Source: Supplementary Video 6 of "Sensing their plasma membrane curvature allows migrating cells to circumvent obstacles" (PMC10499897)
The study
The authors use human HL-60 cells differentiated with DMSO into motile, neutrophil-like cells. They compare wild-type cells with cells lacking Snx33, a BAR domain protein, and examine the leading edge, actin regulators and migration.

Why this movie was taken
It shows a wild-type cell, the reference for a matching movie of a Snx33 knockout cell. The cell carries eGFP-Hem1, a component of the WAVE2 complex, which acts upstream of the Arp2/3 actin nucleator. Cells were plated on fibronectin-coated glass, stimulated with the chemoattractant fMLP (10 nM) and filmed by TIRF microscopy, which images close to the glass. Top panel: eGFP-Hem1 signal, apparently in inverted grey (darker means more signal). Bottom panel: the machine-learning segmentation (ilastik) of WAVE2 signal, in black on white. The printed clock runs from 0 to 60 s over 13 frames, about 5 s apart. Scale bar 10 µm.

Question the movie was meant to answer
Where is the WAVE2 complex at the basal surface of a migrating wild-type cell, and how do the size, shape and position of its segmented signal change over time?

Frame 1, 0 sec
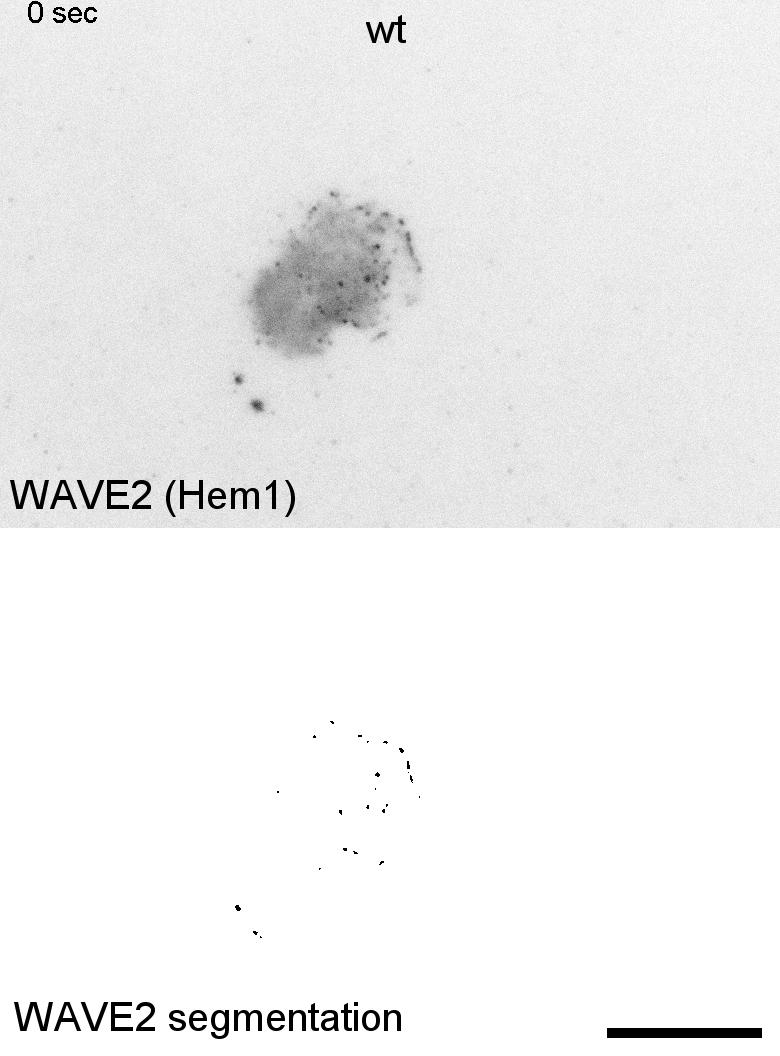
A neutrophil-like HL-60 cell crawls by pushing out a thin actin sheet at its front, and the WAVE2 complex decides where that sheet grows. In work on neutrophils and related cells, fMLP receptors act through G proteins and PI3K to activate Rac, which recruits and switches on WAVE2 at the membrane; WAVE2 then activates Arp2/3, whose branched actin pushes the membrane forward. WAVE2 turns over within seconds and is shed as actin assembles, so its patches can travel as waves with the advancing edge. Hem1 is the blood-cell subunit of this complex, so eGFP-Hem1 reports where WAVE2 gathers on the basal membrane. This wild-type cell sets the normal pattern against which loss of Snx33, a membrane-binding BAR protein, is judged.

At present the cell seems weakly polarised. Hem1 is diffuse beneath the roughly 10 µm cell body, probably a cytosolic pool, with scattered puncta concentrated on one side. There, a short streak about 3 µm long lies beyond the body across a paler zone, probably the edge of a thin lamellipodium. The segmentation finds only small fragments, so no continuous WAVE2 front has formed. Two bright spots off the opposite side may be membrane left behind or a trailing remnant.

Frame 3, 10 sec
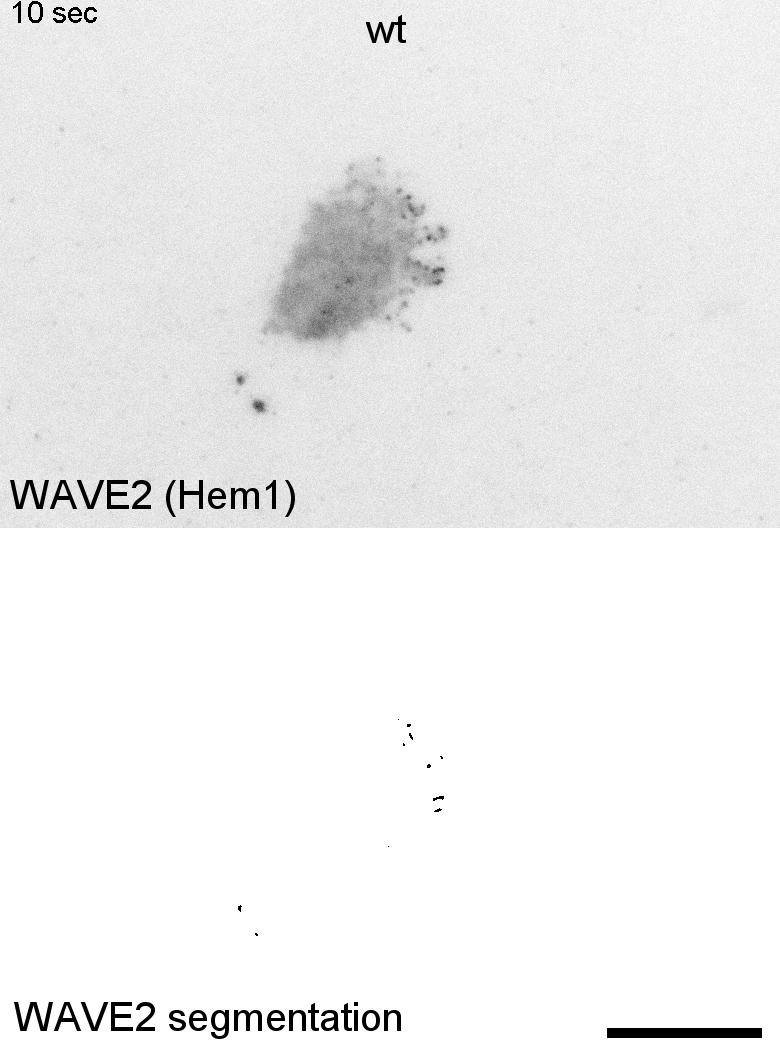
The cell is consolidating its front, with WAVE2 now working at the tips of several small protrusions instead of across the basal surface. The early streak is gone by 5 s, when puncta gather at one end of the leading side. By 10 s that group has faded, and new clusters cap short lobes reaching about 2 µm beyond the body further along the same side. Such replacement within 5 s fits WAVE2 being shed as actin assembles and recruited afresh nearby, so neighbouring protrusions probably compete to become the front. Membrane lifting out of the thin TIRF layer could also erase a patch.

Most puncta under the body have disappeared, leaving the segmented signal mainly at the front, still fragmented. Meanwhile the rear narrows and moves forward by 1–2 µm, so the cell is translocating, probably aided by myosin contraction at the back. The two spots behind it stay fixed on the glass, favouring deposited material over an attached tail.

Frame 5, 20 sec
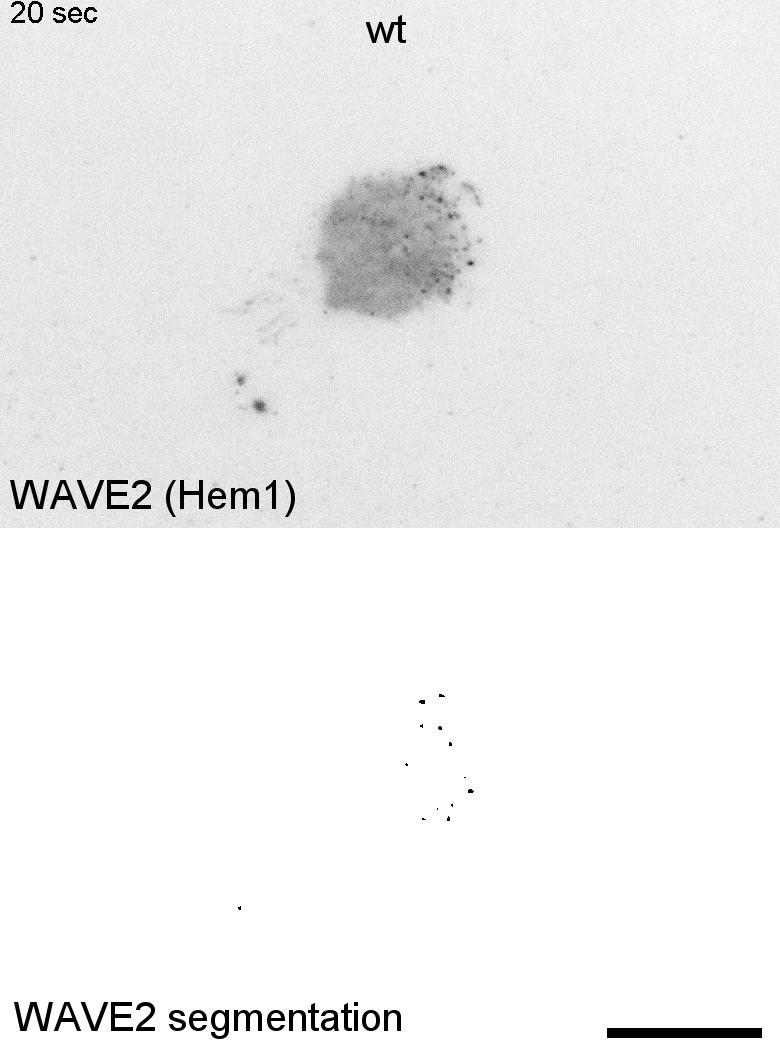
The cell is now pulling in its rear faster than it extends its front. The rear moves up by about 4 µm in 10 s while the foremost Hem1 advances about 2 µm, so the elongated footprint becomes compact and rounded. Actomyosin contraction and release from fibronectin probably drive this. Faint strands appear behind the cell by 15 s and are clearer at 20 s, fitting retraction fibres, thin membrane tethers still stuck to the glass.

At the front, the cell body fills in the gaps between the earlier lobes, so those protrusions have given way to one broader front. WAVE2 forms a scattered band of puncta several micrometres deep. Puncta behind the margin could be complexes the edge has passed or newly recruited ones; 5 s sampling cannot tell. At the corner farthest from the tail, Hem1 forms short arcs ahead of the body, probably new lamellipodial edge. The segmentation remains small dots, so WAVE2 is biased forward but has not joined into a continuous front.

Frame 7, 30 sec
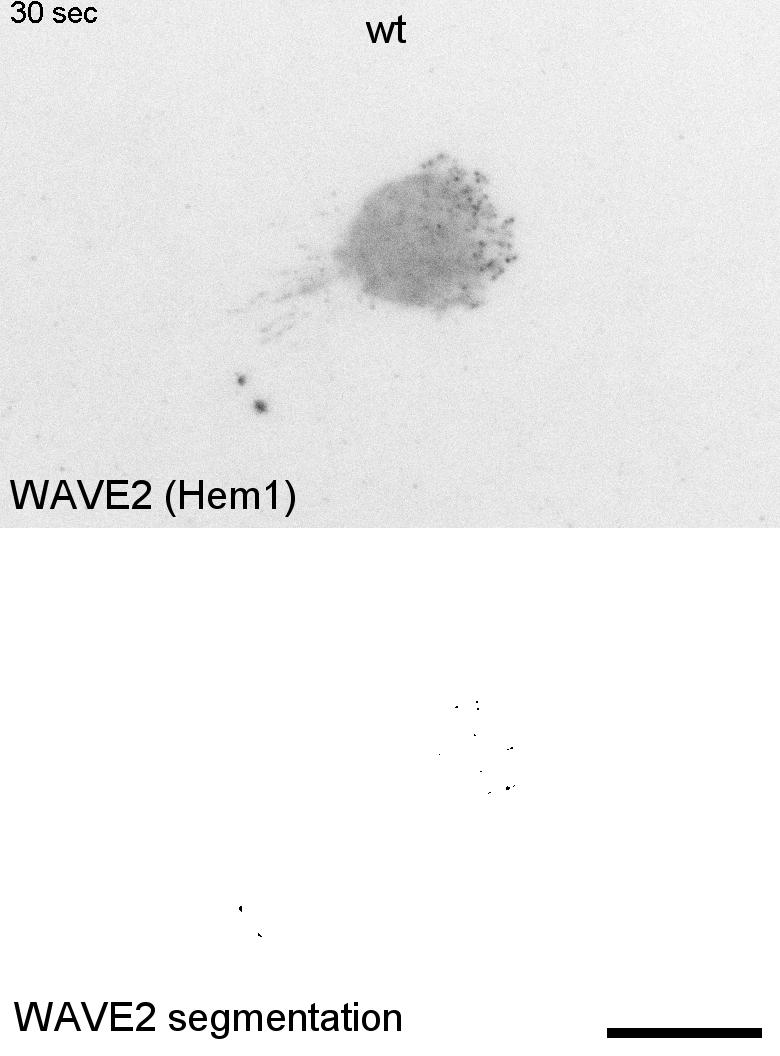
The cell now moves as a coupled unit, with the front slightly ahead of the rear. The foremost Hem1 advances about 2 µm in 10 s, shared fairly evenly between the two 5 s steps, while the rear follows by roughly 1 µm. The rounded footprint becomes a teardrop whose rear tapers into strands. Their far ends stay fixed on the glass as the near ends follow the cell, which strengthens the retraction-fibre reading: adhesions there probably hold while myosin contraction narrows the rear.

WAVE2 keeps pace with the margin as a punctate band about 3 µm deep. Puncta fade at 25 s and partly return by 30 s further forward, consistent with turnover and renewed recruitment rather than dragging of old complexes, though individual puncta cannot be tracked. At 30 s they crowd into small lobes separated by gaps, so protrusion remains patchy along one shared front. The segmentation catches only a few of them, and also marks the two spots left behind, which are unlikely to be active WAVE2.

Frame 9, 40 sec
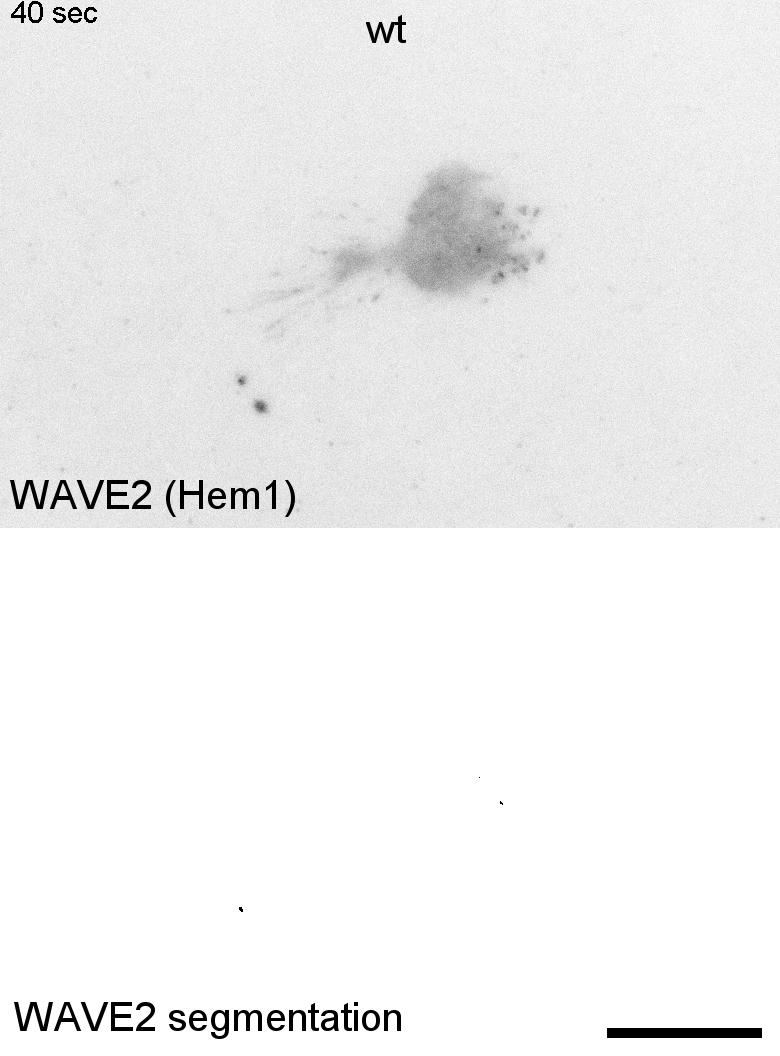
The cell is drawing away from a rear that lags behind it. By 35 s a pad of Hem1-bearing cytoplasm lies where the tapering strands met the body, joined to it by a broad neck. As the back of the main footprint moves on, about 4 µm over the 10 s, the neck narrows and pales. The pad holds back but is not fixed: its rear edge slides forward by about 1 µm between 35 and 40 s, while the far ends of its retraction fibres keep their place on the glass. Adhesions under the pad probably yield slowly, as the pull of the front and myosin contraction draw the tail forward and thin it. The paling could also mean the neck is lifting off the glass. The cell's basal footprint shrinks by roughly a quarter, so part of the body may be lifting too.

WAVE2 also withdraws to a narrower front. A cluster at one front corner at 35 s is gone by 40 s, and the remaining puncta span about 5 µm instead of 9, in two groups opposite the tail. The foremost Hem1 advances about 2 µm, mostly after 35 s, so fewer puncta have not meant a stalled edge. The segmentation drops to two specks, underreporting puncta still visible.

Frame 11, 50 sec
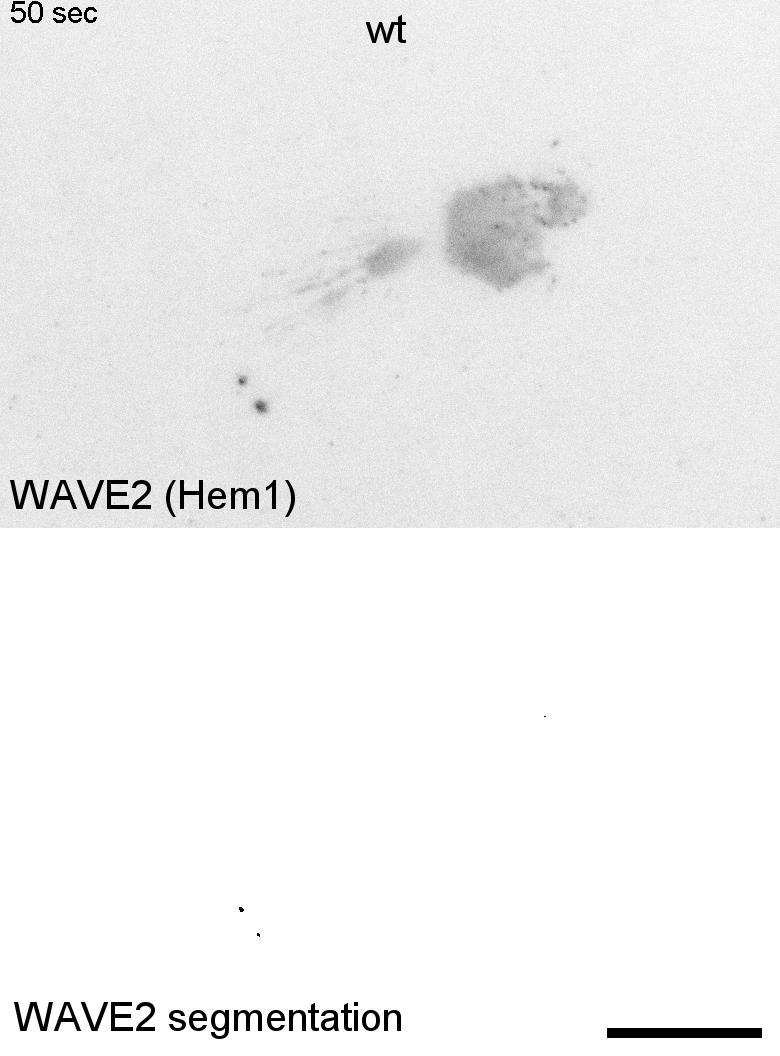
The cell is settling on one of two competing protrusions, which shifts its front toward one corner. At 45 s WAVE2 has mostly left the lobe at the other corner, leaving a couple of faint puncta, and the tip of that lobe then gains almost no ground. The favoured lobe keeps its puncta and advances about 3 µm in 10 s, at a steady pace. By 50 s diffuse Hem1 fills it, probably cytoplasm spread close to the glass, with puncta along its sides and base. This fits lasting WAVE2 recruitment sustaining protrusion, perhaps helped by competition for shared components or by membrane tension, neither measured here; in other work on neutrophils, raised tension suppresses secondary fronts (PMC4900667).

The rear pad keeps sliding, by about 2 µm in 10 s, nearly matching the body, while its fibres trail behind. The neck is still clear at 45 s but fades to a barely detectable trace at 50 s. That trace and the shared motion suggest the neck has mostly lifted beyond TIRF range rather than snapped. The basal footprint shrinks further, so more of the body may also be leaving the glass. The segmentation finds no WAVE2 at the front at 45 s and one speck at 50 s, so it still misses visible puncta.

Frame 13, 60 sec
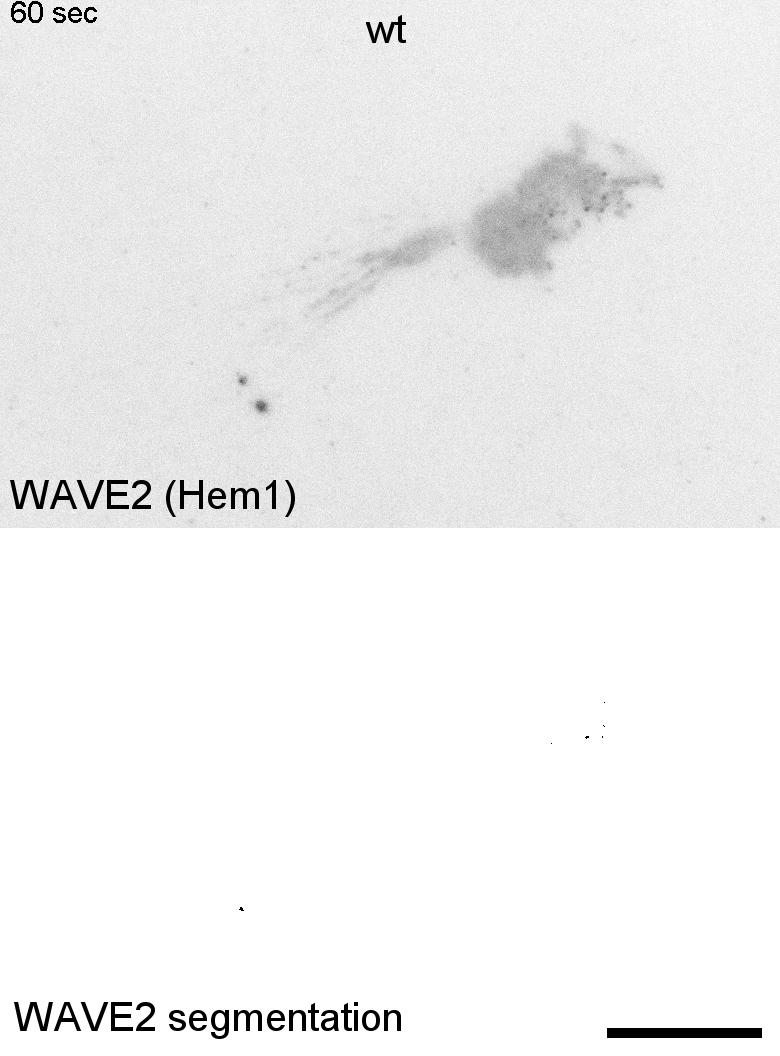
The cell commits to the favoured corner and accelerates there: the foremost Hem1 advances about 5 µm in 10 s, in two similar steps. The new front is broader than one lobe. At 55 s Hem1 puncta cap two tips several micrometres apart, and by 60 s a faint edge spans the pale zone between them, probably the rim of a thin lamellipodium. The strongest puncta now lie a few micrometres behind the foremost tip and along its flank, fitting continued turnover, although lifting of the thin edge could also dim Hem1 there. The losing corner spreads a pale sheet with few puncta at 55 s but has drawn most of it back by 60 s, a brief protrusion that does not last, while the body elongates towards the winner.

The body's rear advances about 1.5 µm. The pad stretches towards it: its front end extends by about 2 µm while its rear end barely moves. The neck, only a faint trace at 55 s, brightens again by 60 s, supporting a tail that had lifted rather than snapped.

The segmentation recovers about five front specks but by 60 s loses one of the two spots behind the cell, still plainly present, so it works near threshold. Throughout this minute, this cell's basal WAVE2 stays small, punctate and forward-biased, never a continuous front.

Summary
In cells like this, chemoattractant signalling recruits WAVE2 to the front membrane, where it activates Arp2/3 to build branched actin. Contraction and adhesion release bring up the rear; neither was labelled here. At 0 s the cell is weakly polarised, with Hem1 puncta under the body and a short streak at one side. By 10 s most body puncta have gone and clusters cap small lobes on the leading side. By 20 s the rear has shortened, leaving retraction fibres, and by 30 s WAVE2 forms a punctate band about 3 µm deep. From 35 s the cell stretches and its basal footprint shrinks, from about 90 to 50 µm² by 50 s. Its neck fades to a trace at 50–55 s and brightens at 60 s, while the rear pad slides forward from 35 to 50 s, so the tail has probably lifted, not snapped. At 40–50 s one front corner loses its puncta and stalls while the other advances. By 60 s the winner has widened and the front has moved roughly 16 µm in a minute.

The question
Partly answered. Basal WAVE2 lies mainly at or within a few micrometres of the leading edge (20 and 30 s), after a wider scatter at 0 s. Its segmented signal is small dots, with short streaks only early, never a continuous front. Front specks number about 20 at 0 s, 9–13 at 5–20 s and 6–11 at 25–30 s, then two at 35–40 s, none at 45 s and one at 50 s, recovering to five at 55–60 s; their position moves with the front. However, the segmentation misses visible puncta and marks the spots left behind, so its numbers are unreliable. Those fixed spots dim by roughly 10–25%, so bleaching may add to the fall, though not to the recovery. TIRF may miss lifted edges. The matching knockout cell shows longer segmented streaks along its front, but one cell of each type cannot show what Snx33 does.

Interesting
First, the front advances fastest at 50–60 s, when both visible puncta and segmented WAVE2 are sparse. Protrusion may need little basal WAVE2, or active WAVE2 may sit on a lifted edge. I am confident of the mismatch, not its cause. Lattice light-sheet imaging of Hem1, Arp2/3 and actin would test this.

Second, the rear pad becomes a nearly separate contact that slides until about 50 s, then lengthens towards the body. The cell may arch between two contacts, with weak, renewing adhesion behind. I am moderately sure: in another wild-type movie from this study, bright field shows a continuous tail where Hem1 nearly disappears between body and tail patch. A membrane marker with interference reflection imaging and an integrin or paxillin label would show whether the neck lifts; myosin inhibition would test what drives the pad.

Third, two Hem1-bright spots stay fixed on the glass, and small dots dot the fibres at 60 s. The cell may shed membrane carrying Hem1, as in migrasomes, but the spots predate the movie and could be debris. I am unsure. Longer movies with membrane and tetraspanin labels would decide.

